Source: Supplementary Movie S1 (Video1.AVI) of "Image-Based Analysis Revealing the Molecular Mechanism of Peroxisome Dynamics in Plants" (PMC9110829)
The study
A review of how fluorescent proteins and microscopy are used to study peroxisomes in plants, mainly Arabidopsis thaliana and the liverwort Marchantia polymorpha, including screens for mutants in which labelled peroxisomes look or are positioned abnormally.

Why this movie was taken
It illustrates live imaging of peroxisomes, which adds information over time that static electron micrographs cannot give. It shows root cells in a single panel. Green is fluorescence from labelled peroxisomes. The caption does not state the plant line; it is most likely Arabidopsis expressing GFP-PTS1 (GFP carrying a peroxisome targeting signal, made from a constitutive promoter), with no mutation or treatment mentioned. Images were collected every 2 s for 1 min (30 frames), and the authors say the movie is shown at double speed. No scale bar or clock is visible in the frames supplied, and the microscope settings are not given.

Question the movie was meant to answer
What do individual peroxisomes in living root cells do over one minute, in position, speed, direction and shape?

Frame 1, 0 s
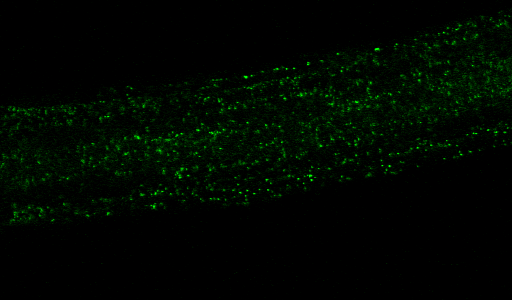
The cells of this root hold hundreds of separate peroxisomes, single-membrane organelles that carry out fatty-acid β-oxidation and make and break down hydrogen peroxide. If the line is GFP-PTS1, as is likely, the receptor PEX5 recognises the tag in the cytosol and delivers folded GFP into the peroxisome matrix. The sharp puncta would then mean that import is working, although the faint haze between them could be out-of-focus peroxisomes in deeper cells, noise or some unimported GFP.

Many peroxisomes line up in rows along the root's long axis, especially near both flanks, with dark lanes between them. This fits elongated cells whose large vacuoles press the cytoplasm into a thin layer against the walls and into strands, though neither walls nor vacuoles are labelled here. Most peroxisomes look round and single; a few bright patches could be touching neighbours, overlap in depth or dividing organelles.

In other work on Arabidopsis, myosin XI motors and actin filaments drive peroxisome movement and the streaming around it, while ER contacts can hold peroxisomes back. One frame cannot separate travelling peroxisomes from tethered ones. Sampling every 2 s should reveal fast runs, pauses and shape changes, though crowding may make quick movers hard to follow between frames.

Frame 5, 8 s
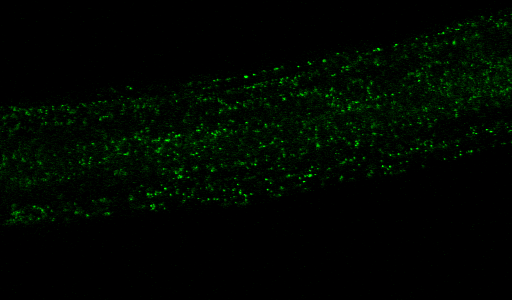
Some peroxisomes are being carried along the cell edge while others barely move, so neighbours a few diameters apart behave differently. In the file along the upper flank, two peroxisomes advance the same way in every frame, covering roughly four to five of their own diameters in 8 s. Just ahead, a pair separates and one member apparently runs to the next peroxisome, which looks brighter by 8 s, probably through overlap or contact. The brightest peroxisome behind them stays put, as does a small cluster near the lower flank, so the root is not drifting.

Steady one-way steps suit transport along actin by myosin XI, or drag in streaming cytoplasm; diffusion would look more random. The stationary ones may be tethered or off an active track, but neither actin nor ER is labelled. Farther along the upper flank, one bright patch resolves into smaller spots, favouring touching peroxisomes over a single large one, though fission remains possible.

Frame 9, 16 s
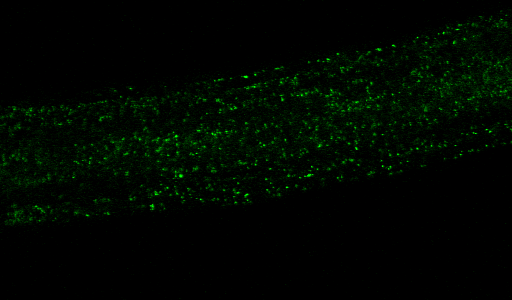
Peroxisomes on active tracks pass parked ones without stopping, so the brief contacts here look like passing overlap, not fusion. Along the upper flank, the two runners keep advancing in near-equal steps, covering about seven apparent diameters in 8 s. The trailing one reaches a stationary peroxisome at 12 s, merges with it into one spot, then emerges ahead by 14 s while the stationary one remains. The leading one reaches the next peroxisome at 14 s, and two spots are separate again at 16 s, though which is which is uncertain.

Near the lower flank, a peroxisome leaves the stationary cluster and travels the opposite way almost as fast. Farther back and farther ahead along this same flank, however, single peroxisomes run the same way as the upper ones, at roughly 0.7 to 0.9 diameters per second. Direction is therefore set by the local stretch, probably by each cell or cytoplasmic strand, and not by the side of the root. This fits differently oriented actin bundles used by myosin XI, or separate streaming lanes, with the parked peroxisomes probably tethered nearby.

A faint curved thread inside the upper flank could be an elongated peroxisome or peroxule, but unresolved neighbours would look similar.

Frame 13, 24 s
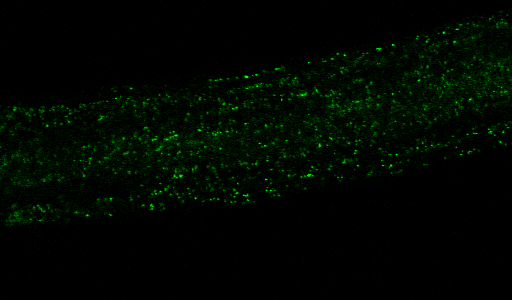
Peroxisomes keep joining the same route along the upper flank, so the track or stream outlasts any single traveller. A faint one that had crept up behind the parked row since the start, at about a fifth of a diameter per second, probably speeds up from 18 s, covering roughly four diameters by 24 s and closing on a stationary one. Farther ahead, another scarcely moves from 18 to 20 s, then speeds up toward the brightest one, which still has not moved. Creeping before running would fit release from a tether or fuller engagement of myosin XI, though swapped identities could mimic it. A third, which reached the brightest one at 16 s, is probably the spot that emerges just ahead of it by 20 s and moves on more than one diameter by 24 s, so traffic gets past that parked peroxisome too.

Near the lower flank, a peroxisome again runs the opposite way, about six diameters in 8 s, and ends beside a parked neighbour. The two directions therefore persist in separate stretches.

A bright patch deeper in the lower half separates into two spots by 24 s; a fainter neighbour was already there, favouring contact over fission. The curved thread suspected at 16 s now looks like part of a small ring of faint spots, two to three diameters across. Separate peroxisomes around an unlabelled round body, perhaps a plastid or nucleus, fit better than a peroxule.

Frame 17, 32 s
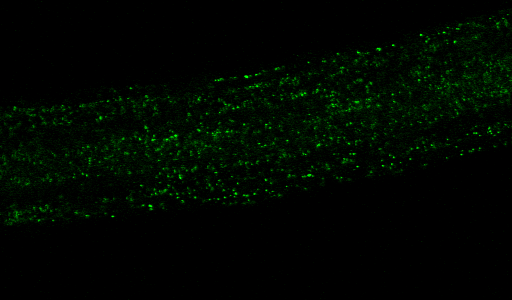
Traffic around the brightest upper-flank peroxisome continues: arrivals overlap with it, then a spot appears beyond it while it holds its place. The peroxisome that had sped up toward it covers about two diameters from 24 to 28 s and is merged with it by 30 s; a spot emerges just ahead by 32 s. The earlier arrival at 16 s was followed by a departure after the same delay of about 4 s, so the parked one looks more like a brief stop than an end point, though identity is lost during overlap. At the back of the row, the latest newcomer merges with the rearmost parked peroxisome by 28 s, and an extra spot is resolved just ahead by 32 s.

Farther along the same flank, one runner covers about five diameters in 8 s and reaches a parked peroxisome at 32 s, while another a few diameters behind it comes to rest by 28 s. Neighbours that stop and go independently fit individual motor engagement and tethering better than one uniform stream. Near the lower flank, the opposite-way runner passes its parked neighbour and covers about six diameters.

Deeper in the lower half, the pair that separated by 24 s parts further at 26 s, then its left member dims and leaves its place while the other remains. It moved away or left focus, leaving contact likelier than fission.

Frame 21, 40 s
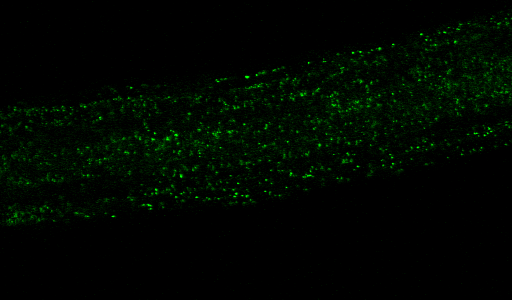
Peroxisomes continue to creep, run and meet parked neighbours on the upper flank. Behind the brightest one, another creeps about half a diameter per frame until 36 s, moves more than one diameter by 38 s, and has merged into the bright spot by 40 s. A slow phase before a run fits a tether giving way or myosin XI engaging more fully, though streaming could also pull it along. On the far side, the spot that had emerged by 32 s moves on and has joined the next parked peroxisome by 36 s. The brightest one still has not shifted.

At the back of that row, a bright spot at 34 s resolves into separate peroxisomes by 36 s, again favouring contact over fusion. Well behind the row, a faint peroxisome is advancing along the flank by 38 to 40 s.

Near the lower flank, a peroxisome moves the opposite way at just over one diameter per frame from 32 to 36 s, then probably continues past a parked one, though crowding leaves its identity uncertain. Farther along the upper flank, the runner that met a parked peroxisome at 32 s has stopped: two spots are separate again by 36 s, one slips back about two diameters by 38 s, and both then barely move. A run can therefore end in parking beside a neighbour.

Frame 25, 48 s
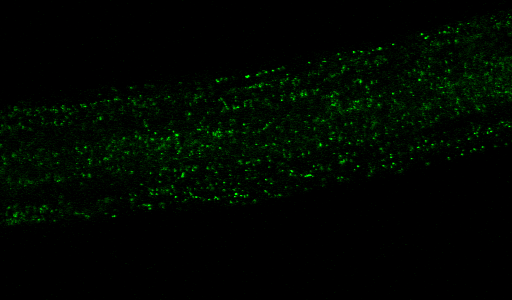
Long runs continue on the upper flank, although the stretch around the brightest peroxisome is quieter. The faint peroxisome behind the row covers about eight diameters from 40 to 48 s, roughly one diameter per second, and passes a parked one at 44 s. The brightest one keeps its place; the signal that merged with it bulges forward at 42 s, then the bulge is gone while the next peroxisome looks broader at 44 s. That arrival probably moved on like the earlier ones, but the crossing is not resolved.

Just inside this flank, peroxisomes form an oblique row across the root's long axis. A looser, beaded version was there in the first seconds, broke up around 10 to 20 s, and has filled in since; it looks beaded at 44 s and more like a thin continuous line by 48 s. That favours close neighbours returning to a fixed structure over one elongated peroxisome, although a peroxule remains possible. They may lie in a cytoplasmic strand crossing the vacuole or beside an end wall; neither is labelled.

Deeper in, a bright patch dims and breaks into fainter spots from 44 s, while its neighbour persists, so loss of focus or dispersal is likelier than general bleaching. Near the lower flank, the opposite-way runner is probably the spot that emerges beyond the parked cluster at 42 s and covers about five diameters by 48 s.

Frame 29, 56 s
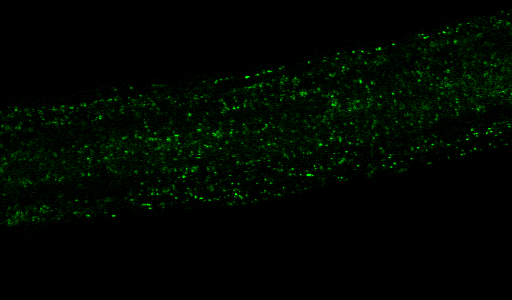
Runs continue near both flanks while the peroxisomes nearest the brightest one make only small shifts, so the quiet there is local. The faint runner behind the row keeps to roughly one diameter per second, covering about nine diameters by 56 s and closing on the rear patch. Near the lower flank, a peroxisome covers about six diameters the opposite way from 50 to 56 s.

Just ahead of the brightest peroxisome, an extra spot is resolved by 50 s, then two neighbours draw together until they look like one brighter, elongated spot at 54 to 56 s. One creeps forward and the other back, each at less than a fifth of a diameter per second. Contact or overlap explains this better than fusion, and the closing could come from weak motor pulling in opposite directions or jostling by cytoplasm. Behind the brightest one, the rearmost patch shrinks and a chain of fainter spots becomes clearer, probably as clustered peroxisomes spread apart.

The oblique row just inside this flank stays nearly continuous, with beads along it, as expected of neighbours lined up on a lasting structure. Deeper in the lower half, a bright peroxisome elongated at 48 s resolves into two spots by 50 s; contact with a faint neighbour is likelier than fission, which is not excluded.

The brightest peroxisome has held its place for nearly the whole minute, so its retention outlasts all the traffic past it, as expected of a stable tether, though none is labelled.

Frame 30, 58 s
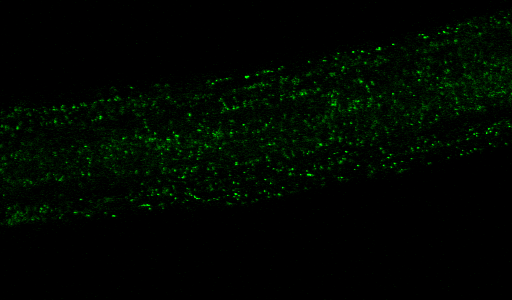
Contact between peroxisomes proves reversible again: ahead of the brightest peroxisome on the upper flank, the elongated spot formed by 56 s resolves into a short row of separate spots. This supports the earlier reading of touching or overlapping neighbours over fusion. The rear patch on this flank also splits, as one peroxisome sits about one diameter farther back, just as the faint runner from behind arrives within two diameters of it. A small reverse shift could reflect release from a neighbour or local jostling as easily as myosin XI transport.

Near the lower flank, a peroxisome shifts roughly two diameters in the opposite direction and closes on the neighbour ahead. Together they form a nearly continuous curved line, more likely crowding than a peroxule.

The brightest peroxisome and several others deeper in the root still hold their places. Over the minute, some peroxisomes stay parked while others creep or make directed runs, the longest lasting 20 s, as expected if tethering competes with actin-myosin pulling or streaming, none of which is labelled. In Nicotiana leaves, peroxisomes and a motor-free tracer move at similar speeds and slow together when myosin XI is inhibited (PMC4591342), so passive carriage remains possible. No fission or fusion is clearly resolved.

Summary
Root cells keep hundreds of peroxisomes in cytoplasm probably thinned by large vacuoles; the peroxisomes line up along the root axis. The sharp puncta are consistent with working matrix import, if the line is GFP-PTS1. Throughout the minute, parked peroxisomes share the cytoplasm with creeping and running ones. Most runs on the upper flank go one way; the lower flank carries peroxisomes the opposite way in its middle stretch and the same way farther back and farther ahead, so direction is local, probably to each cell or strand. Runners meet parked peroxisomes, overlap and usually reappear beyond them, as at 12 to 16 s, 16 to 20 s and 28 to 32 s; some stop, as after 32 s. Quiet spells are local: a faint upper runner travels from 38 to 58 s while the row ahead barely moves. In other Arabidopsis work, myosin XI on actin drives such runs and ER contacts restrain peroxisomes. Switching between pulling or streaming and tethering would explain the pattern, but none of these is labelled here.

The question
The movie answers partly. Position and direction are clearest: about 60% of peroxisome positions, beyond chance, are still occupied 8 s later, and at least a quarter after 58 s, while others run along the root axis, with direction differing between stretches of the same flank. Runners cover roughly 0.5 to 1 apparent diameter per second, and creepers about 0.2, sometimes speeding up into a run (18 to 24 s, 36 to 38 s). Without a scale bar, absolute speed is unknown. If a peroxisome is about 1 µm across (PMC3721060), runs would be near 0.5 to 1 µm/s, close to the mean of 0.77 µm/s reported in leaf epidermis (PMC13012880), but blur makes this rough. Sampling every 2 s in crowded cells may hide faster movers or swap identities. Shape is answered poorly: most peroxisomes look round, and apparent elongation is usually explained by neighbours (48 to 58 s). No fission, fusion or peroxule is clearly resolved.

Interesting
First, the brightest upper-flank peroxisome stays put while others reach it and spots leave beyond it, about 4 s after the arrivals at 16 and 28 s. It may be firmly tethered, perhaps to ER, or be an unresolved cluster beside the track. Its retention is well supported, the passage fairly well, the cause a guess. Imaging ER and actin markers, or measuring its recoil with optical tweezers, would test this.

Second, opposite directions occur in successive stretches of one flank, and neighbours on the same stretch stop and go independently. Actin polarity may differ between cells, with motors or tethers acting on each peroxisome. I am confident of the directions, less of the cause; longer, faster imaging with actin, cell outlines and a second organelle marker, in wild type and myosin XI mutants, would separate shared flow from individual transport.

Third, an oblique row crosses the root axis in the first seconds, loosens around 10 to 20 s, and is most complete from 48 to 58 s. Peroxisomes may return to a transvacuolar strand or end wall. The row is fairly clear, its identity uncertain; tonoplast and wall markers with z-stacks would decide.

